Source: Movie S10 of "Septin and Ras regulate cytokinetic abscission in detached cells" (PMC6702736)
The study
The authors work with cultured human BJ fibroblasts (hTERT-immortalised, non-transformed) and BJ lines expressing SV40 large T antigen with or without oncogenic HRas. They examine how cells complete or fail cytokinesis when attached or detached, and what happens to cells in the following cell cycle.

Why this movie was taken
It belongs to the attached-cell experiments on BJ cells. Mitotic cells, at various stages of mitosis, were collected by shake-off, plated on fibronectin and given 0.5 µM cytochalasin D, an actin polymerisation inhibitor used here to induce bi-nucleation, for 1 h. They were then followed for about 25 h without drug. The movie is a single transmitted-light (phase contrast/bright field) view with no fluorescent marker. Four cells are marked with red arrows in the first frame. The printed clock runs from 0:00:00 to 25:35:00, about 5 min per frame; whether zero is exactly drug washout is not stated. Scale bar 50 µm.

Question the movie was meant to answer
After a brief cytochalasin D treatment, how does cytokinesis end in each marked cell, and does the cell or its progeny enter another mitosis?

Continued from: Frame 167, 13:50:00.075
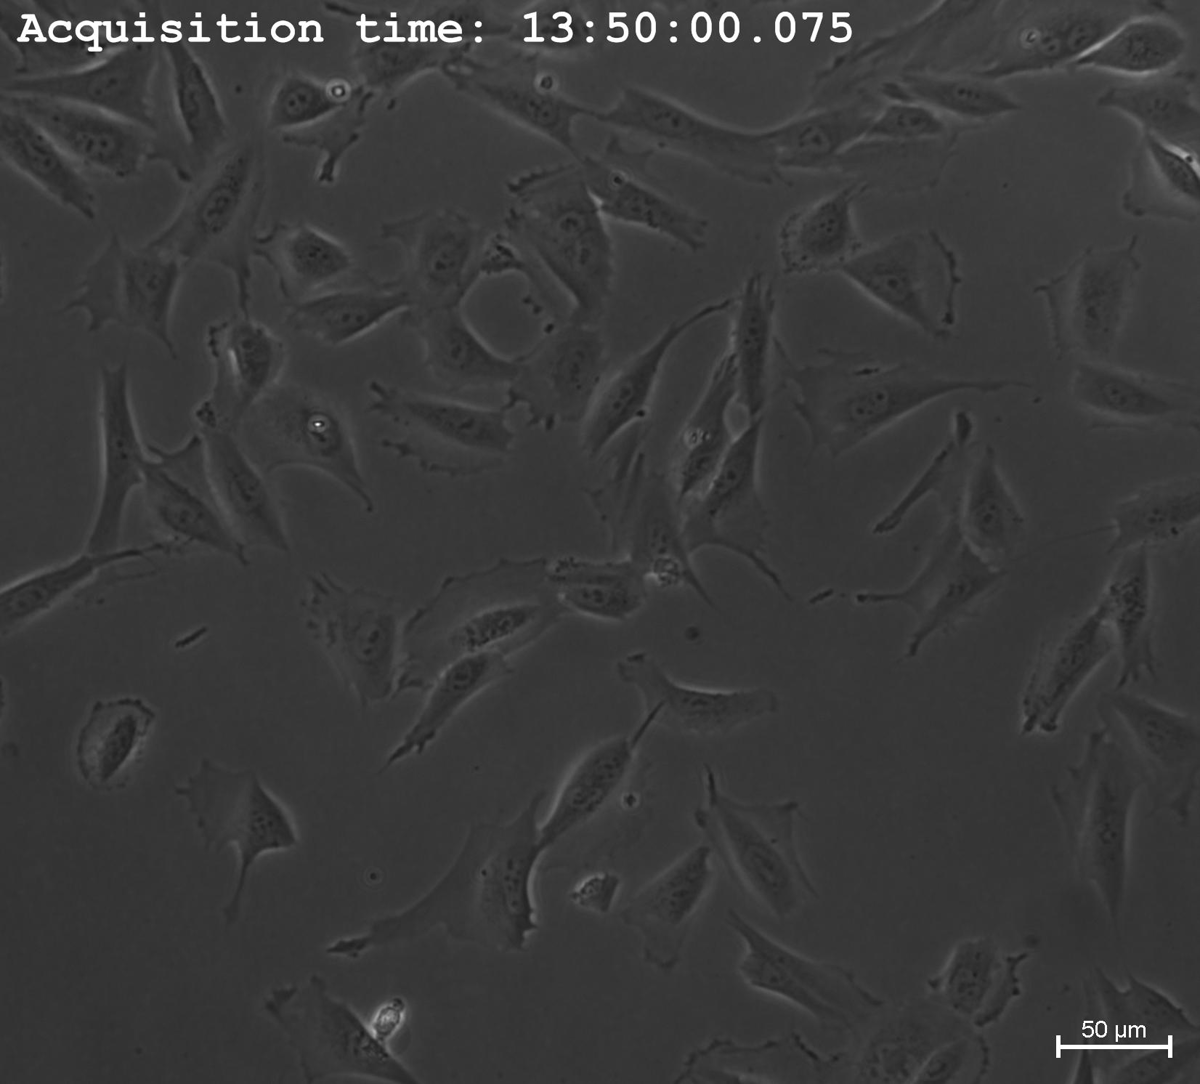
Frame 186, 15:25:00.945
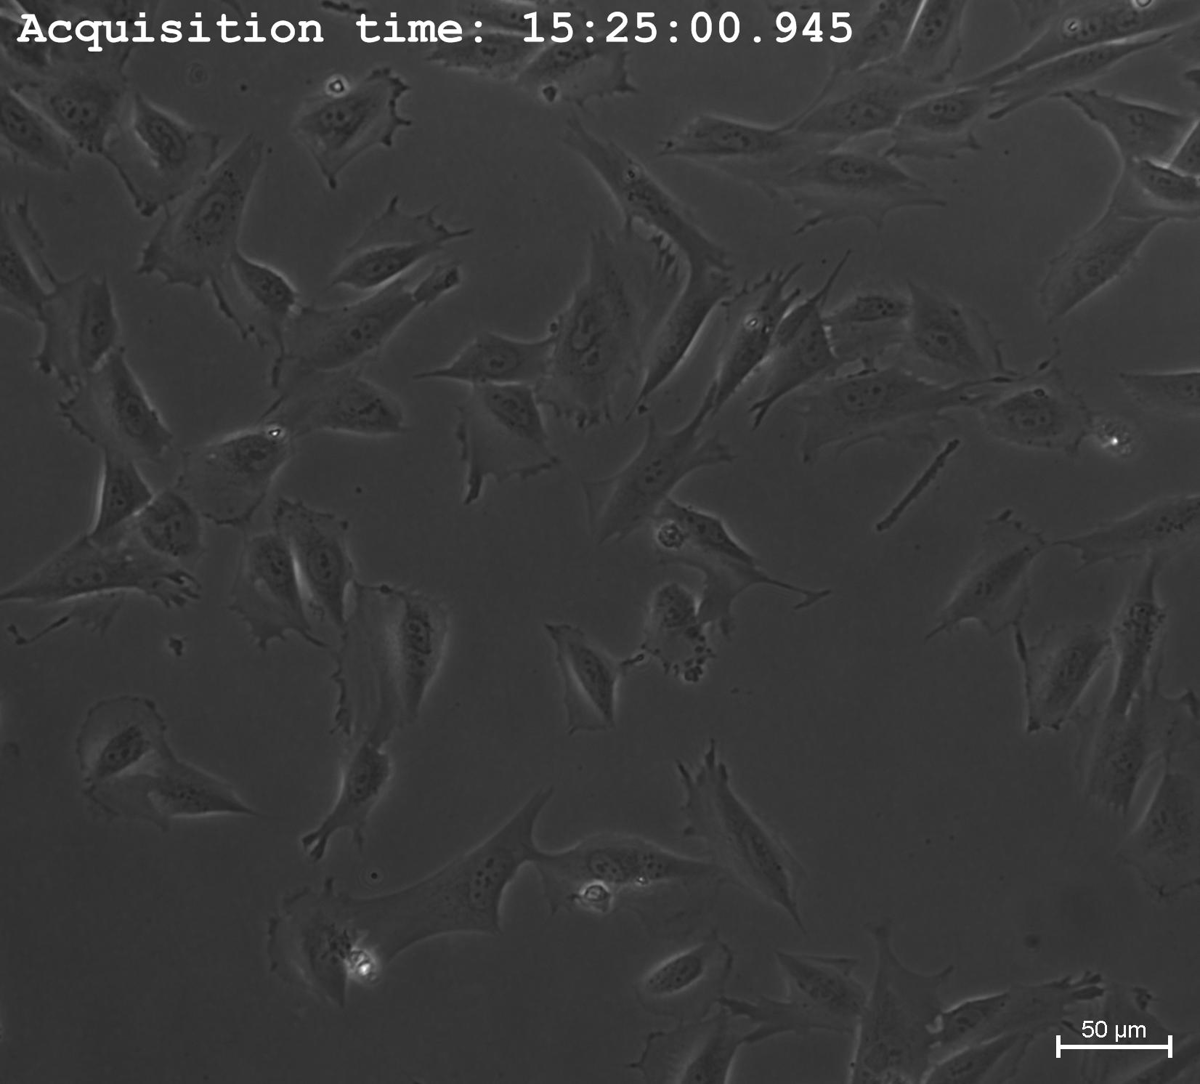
The fibroblasts remain mostly migratory, and their contact-breaking now often leads to a change of direction. In the central cluster, the smooth concave edge closes around a nearly circular gap by 14:05. The gap narrows, then opens by 14:40 as a contact gives way; the bordering cells later regroup, consistent with a contractile margin under tension between anchored ends.

The marked left cell, the broad ruffled one below, loses its right-hand attachment, gathers a thick body by 14:40 and is elongated along a new axis by 14:55. The marked right cell, its tail now drawn in, has reached the lower centre, where it shortens and then stretches sideways between two neighbours by 15:15. Both keep a single undivided body. Nearby, a narrow junction parts by 14:05, and one partner then travels tens of micrometres with a trailing tail; adhesion release explains this, and late abscission remains unproven.

At the upper-right edge, a smooth, bright-rimmed cell stays lens-shaped until 14:10, is crossed by a bright partition at 14:15–14:20 and flattens from 14:25. That sequence favours a division, but the cell is unusually large and a bright particle passing over it could mimic a cleft. A rough, bright cell at the lower right flattens within 15 minutes, favouring contraction.

The attached rod has lost its knob, so the neighbouring cell probably caused that shape.

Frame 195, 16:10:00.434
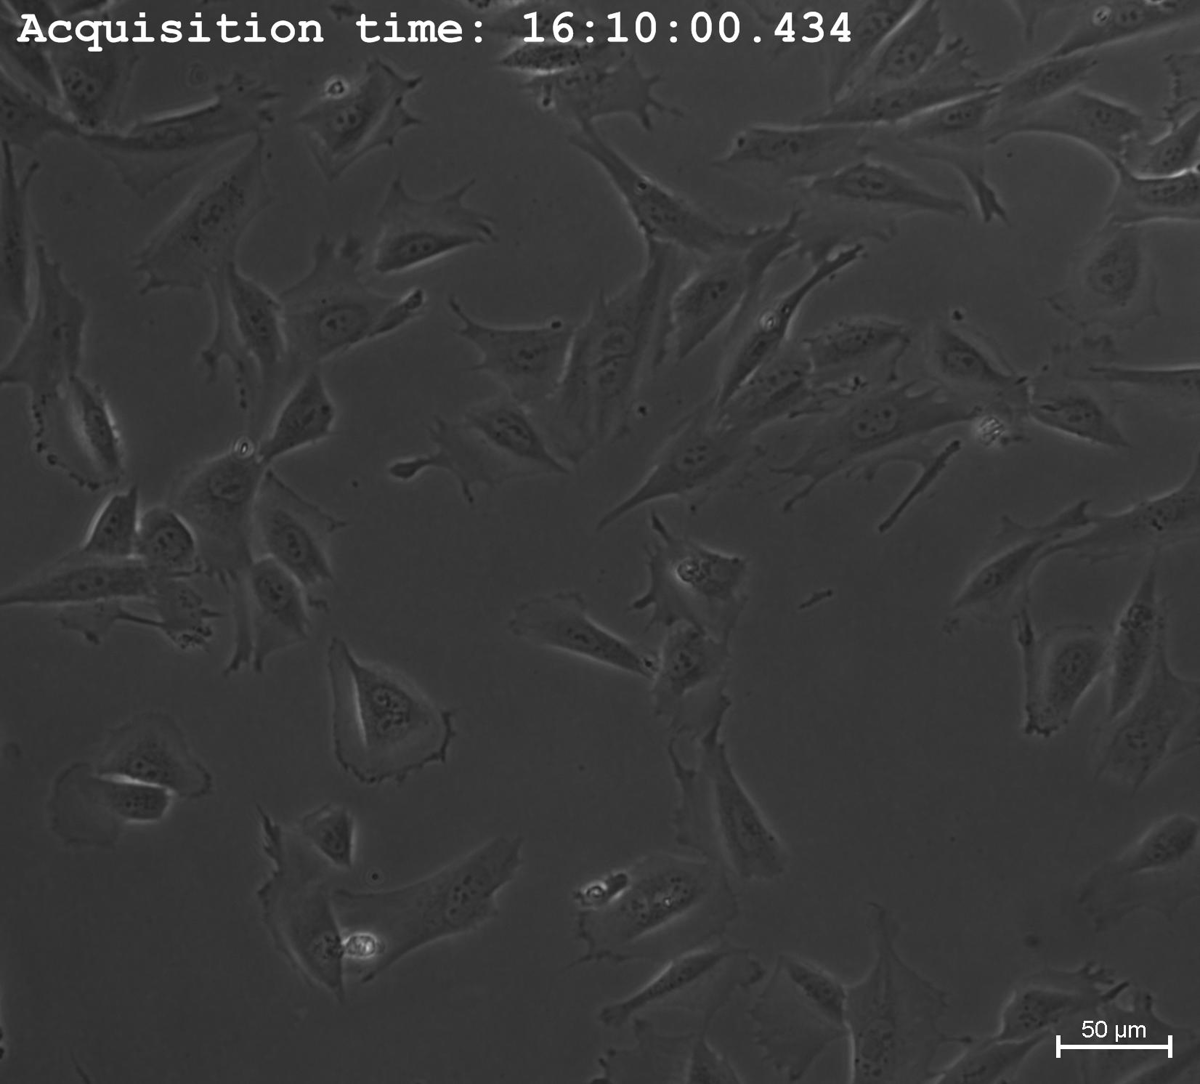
The fibroblasts remain in migratory interphase, and the cells below the central cluster now resolve their tension by snapping processes and respreading. One cell draws back its long rightward process by about 15:40 and leaves a small detached piece behind, so the cytoplasm probably parted before the tip adhesions released. The rough, compact cell just below it smooths and spreads by 16:10, again fitting reversible contraction.

Both binucleate marked cells also lose an anchor. At lower centre, the narrow junction between the marked right cell and a broad neighbour holds until about 15:50 and is gone by 15:55; the marked cell then widens into a flat lamella, with two adjacent nuclei in one body. The marked left cell, broad and ruffled, parts from the cell below and becomes teardrop-shaped, its two nuclei close together. Neither rounds.

At the upper right, a spread cell leaves its neighbours by 15:50 and becomes flat and nearly circular, suggesting lost polarity. The bright body relocates between distant cells, supporting a floating particle. No cell clearly rounds and furrows, although dimmed illumination around 15:40 limits brightness as a cue.

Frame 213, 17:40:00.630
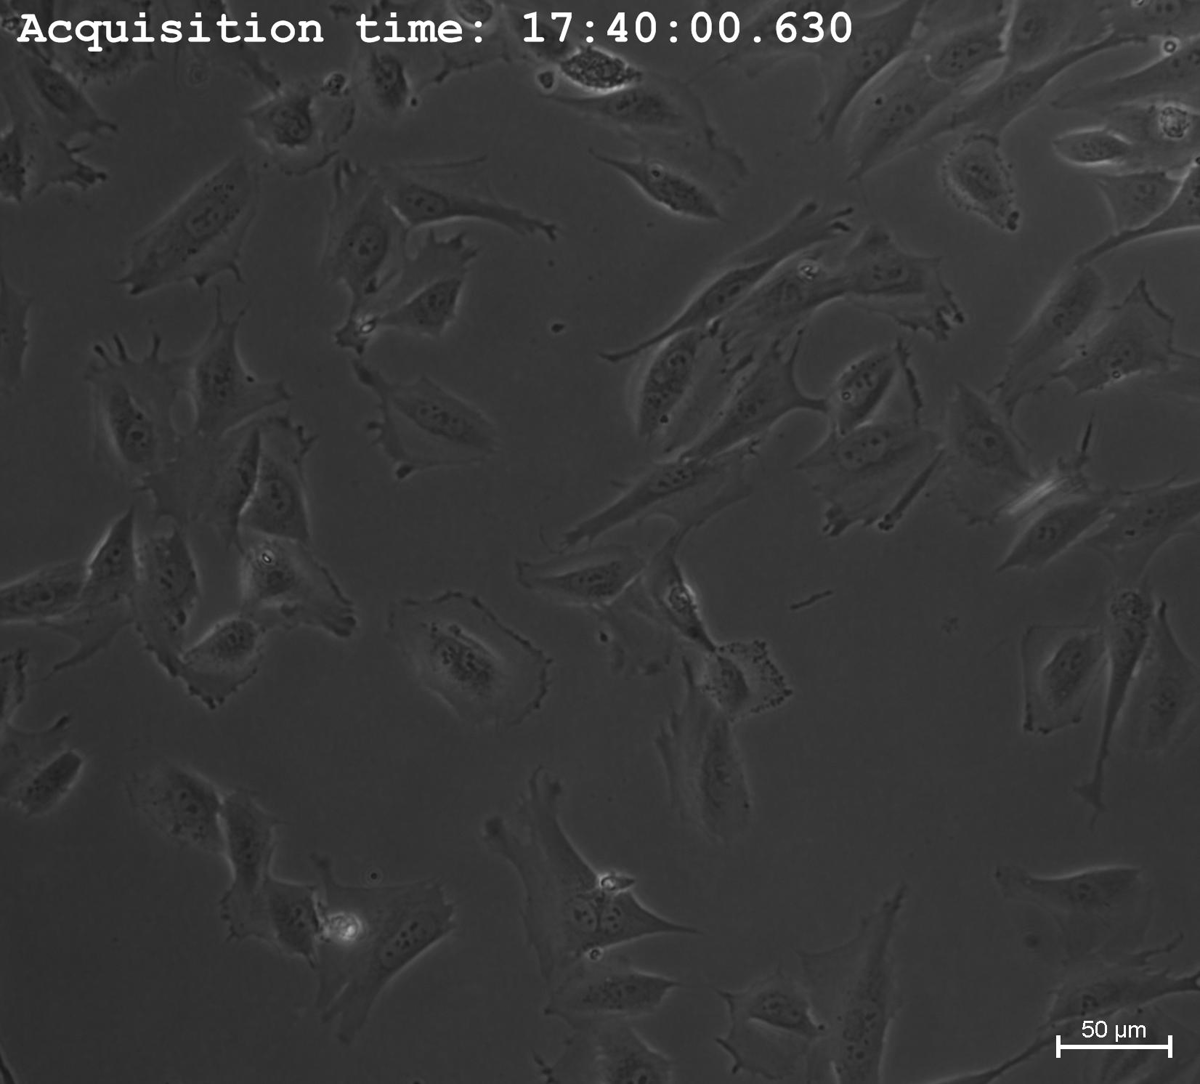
The fibroblasts remain mainly in migratory interphase, with one possible mitosis at the upper-right edge. A spread cell there draws into a bright, irregular body between 16:40 and 16:55. By 17:25 two compact bodies lie close together, and by 17:40 one is a smooth lens and the other is round and granular. Cleavage could produce this, but no furrow is resolved and contraction beside a second, rough cell fits as well.

The flat, circular cell nearby elongates by 16:55, supporting a temporary loss of polarity. The marked left cell stretches by 16:55, with two nuclei side by side, then becomes a nearly round disc by 17:40, so polarity can form and lapse within an hour without division. The marked right cell at lower centre develops three competing arms around its two adjacent nuclei but stays undivided. Some seventeen hours after cytokinesis failed, neither binucleate cell shows premitotic rounding.

At upper centre, another cell stays granular and contracted from 16:55 onward. That may be slow recovery or early damage, and its rough outline argues against mitosis.

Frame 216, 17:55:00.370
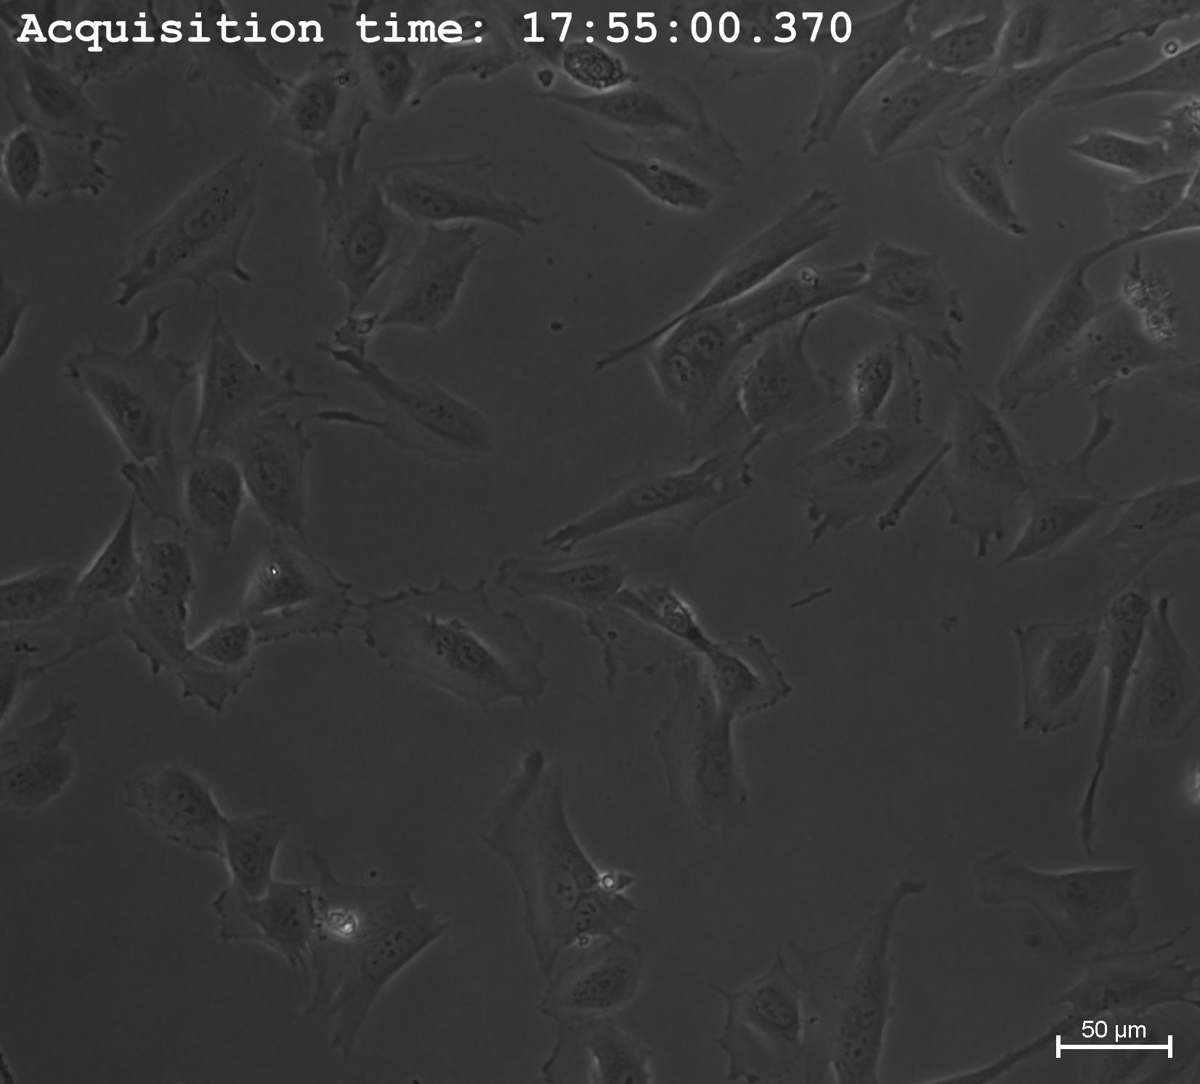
The fibroblasts stay in migratory interphase, and several contracted or unpolarised cells spread along a new axis within minutes. The marked left cell, a broad disc, pushes its lamella toward the left-hand cluster and appears to meet a neighbour by 17:50, so its polarity recovers without division. That neighbour is itself a daughter from the marked upper pair at upper left. At the upper right, a serrated cell smooths and elongates by 17:50, and a compact cell at the left edge flattens, both probably through renewed actin-driven protrusion.

Other cells withdraw. A central-cluster cell draws in its rightward process by 17:45, and the three-armed marked right cell loses its right arm, favouring one main axis. A bright line runs between its two nuclei, but one continuous outline moves both together, so it is more likely a fold or the nuclear edges than a border between two cells.

Near the upper-right edge, the lens-shaped cell grows pointed ends while its granular partner stays rough. This unequal recovery weakens the sister-pair reading but does not exclude it. No furrow is visible.

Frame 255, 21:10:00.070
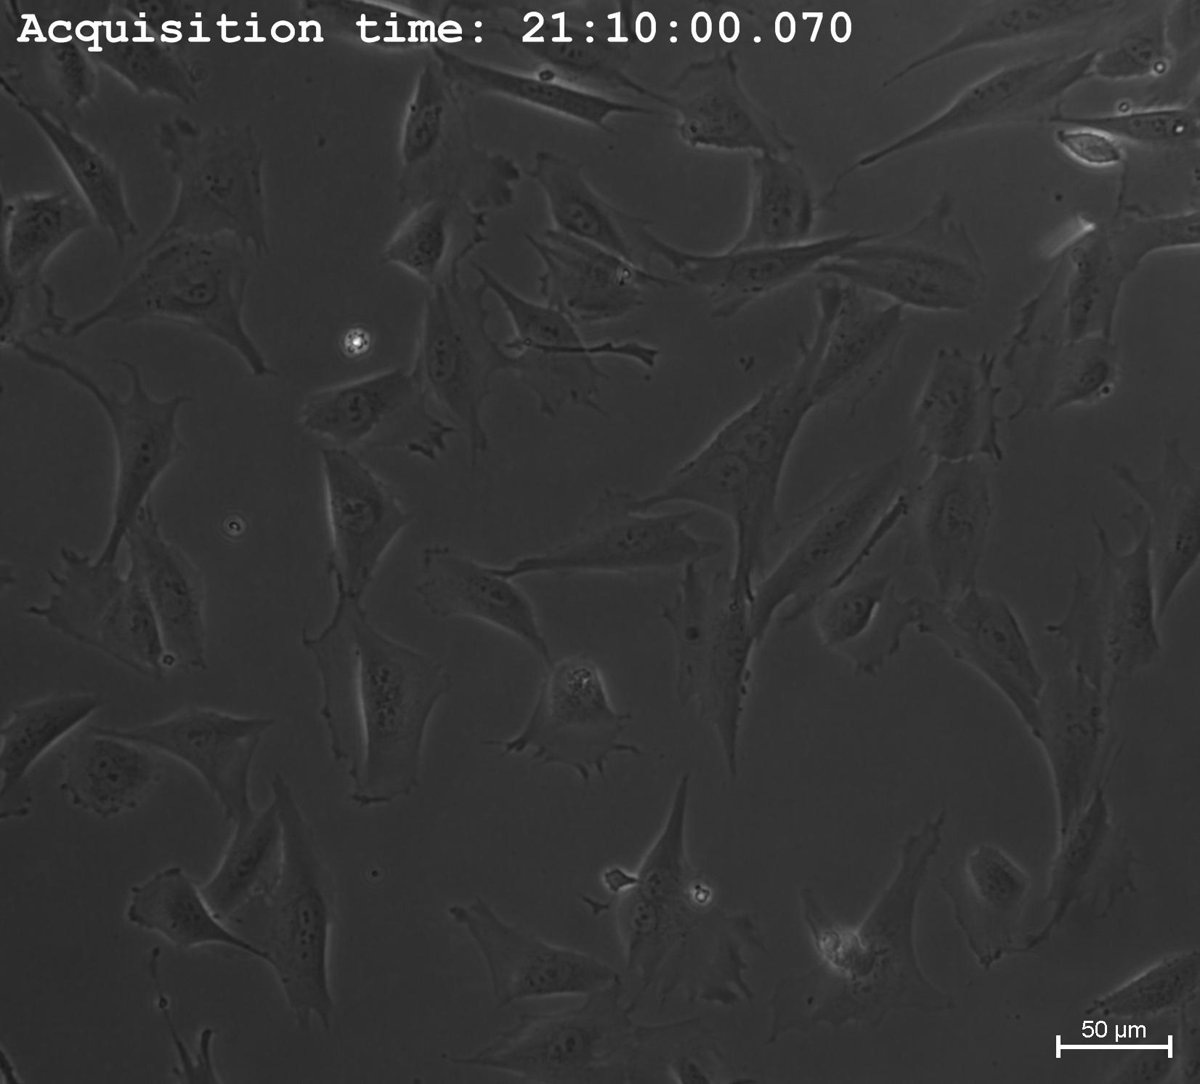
The fibroblasts remain mainly in migratory interphase, with no cleavage evident. One candidate for mitotic entry is at the upper-right edge, where a slender, bright cell appears to have become a compact, smooth oval by 21:10. Retraction looks similar, so it needs a furrow or a daughter pair to count.

The central cluster shows collective alignment: its crowded cells elongate side by side by 19:00–20:05, probably because neighbours confine sideways protrusion, and the group then loosens and reorients. Beside it, a cell's long arm is stretched by 18:30 toward the cells above; the arm then shortens and the body is compact by 19:30, consistent with released tension.

Both binucleate marked cells stay in interphase. The left one narrows to a spindle by 18:30, is a broad ruffled disc again at 20:05–20:40 and is elongated by 21:10, so its polarity comes and goes without division. The right one, at lower centre, flattens, pulls up toward the central cells and turns back down with two nuclei in one body throughout. Next to the left cell, the daughter of the marked upper pair, with one nucleus, detaches by 20:15. A granular, rounded cell at upper left at 19:00–19:30 is no longer evident by 20:05; respreading is likelier than mitosis given its rough edge.

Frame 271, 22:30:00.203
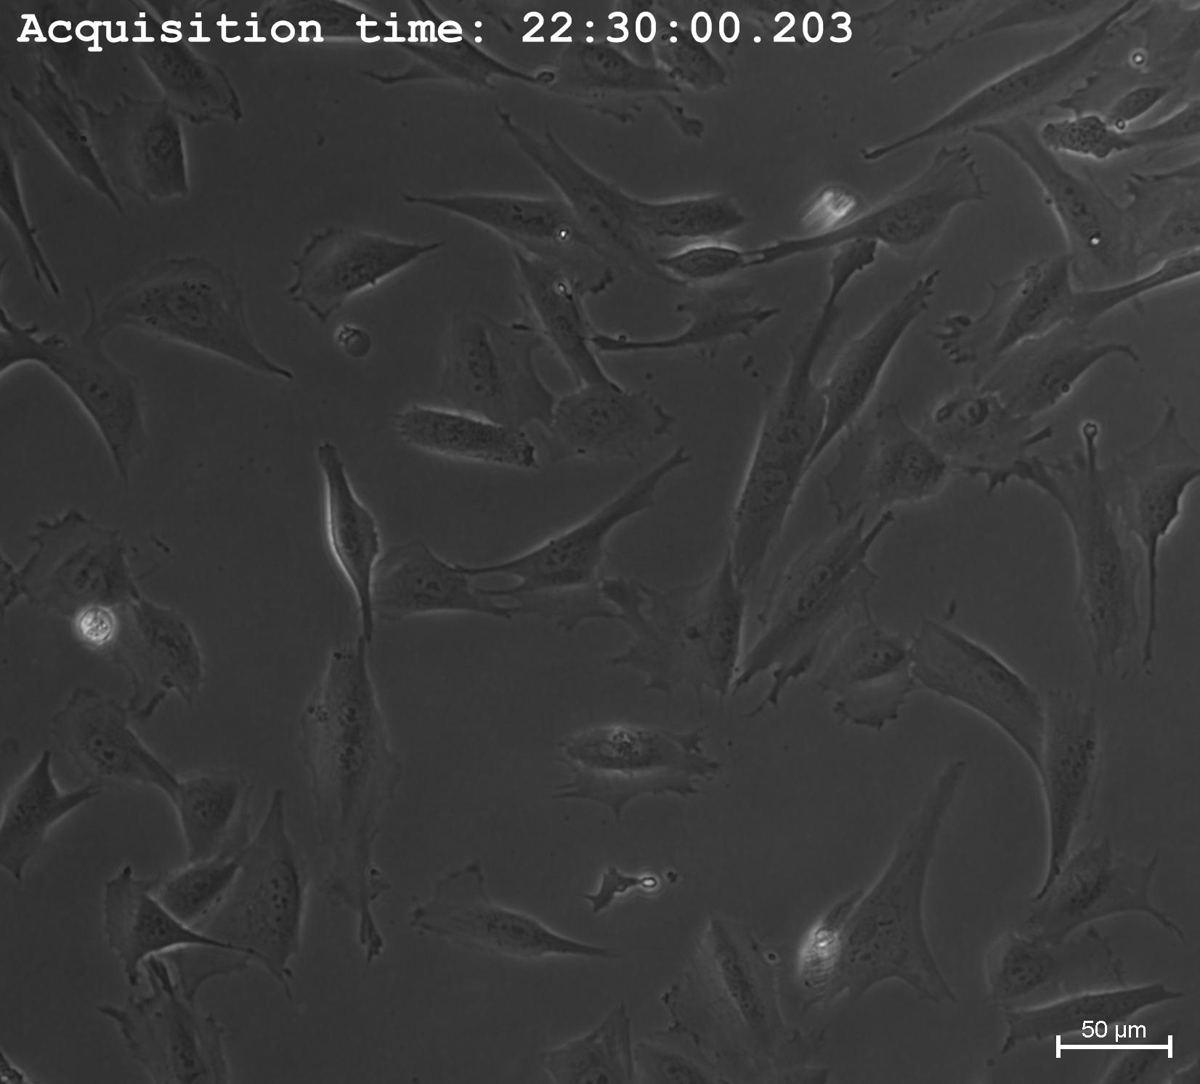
The fibroblasts stay in migratory interphase, and none furrows. The smooth oval cell at the upper-right edge, my candidate for mitotic entry, keeps its lens shape until 21:35, then draws out by 22:05. A granular, rough-edged body lies there at 22:30 with no clear daughter pair, so contraction is likelier, although crowding makes identity uncertain.

Other cells gain or change direction. One at the left of the upper-central group extends leftward by 21:35 and detaches by 22:05; by 22:30 it has a broad ruffled front and a tapering tail, as protrusion leads and the rear follows. Left of centre, the daughter of the marked upper pair narrows to a bright spindle by 22:05. It is thickening as its side lamella withdraws, which could be ordinary retraction or the start of premitotic rounding. The marked left cell just below it stays long and flat with two nuclear profiles.

At lower centre, the marked right cell moves off from the debris that has lain there since the start, and stays flat and undivided. The bright sphere that drifts in by 21:50 and lodges over the lower-left cells is probably a floating cell, so it does not show mitosis.

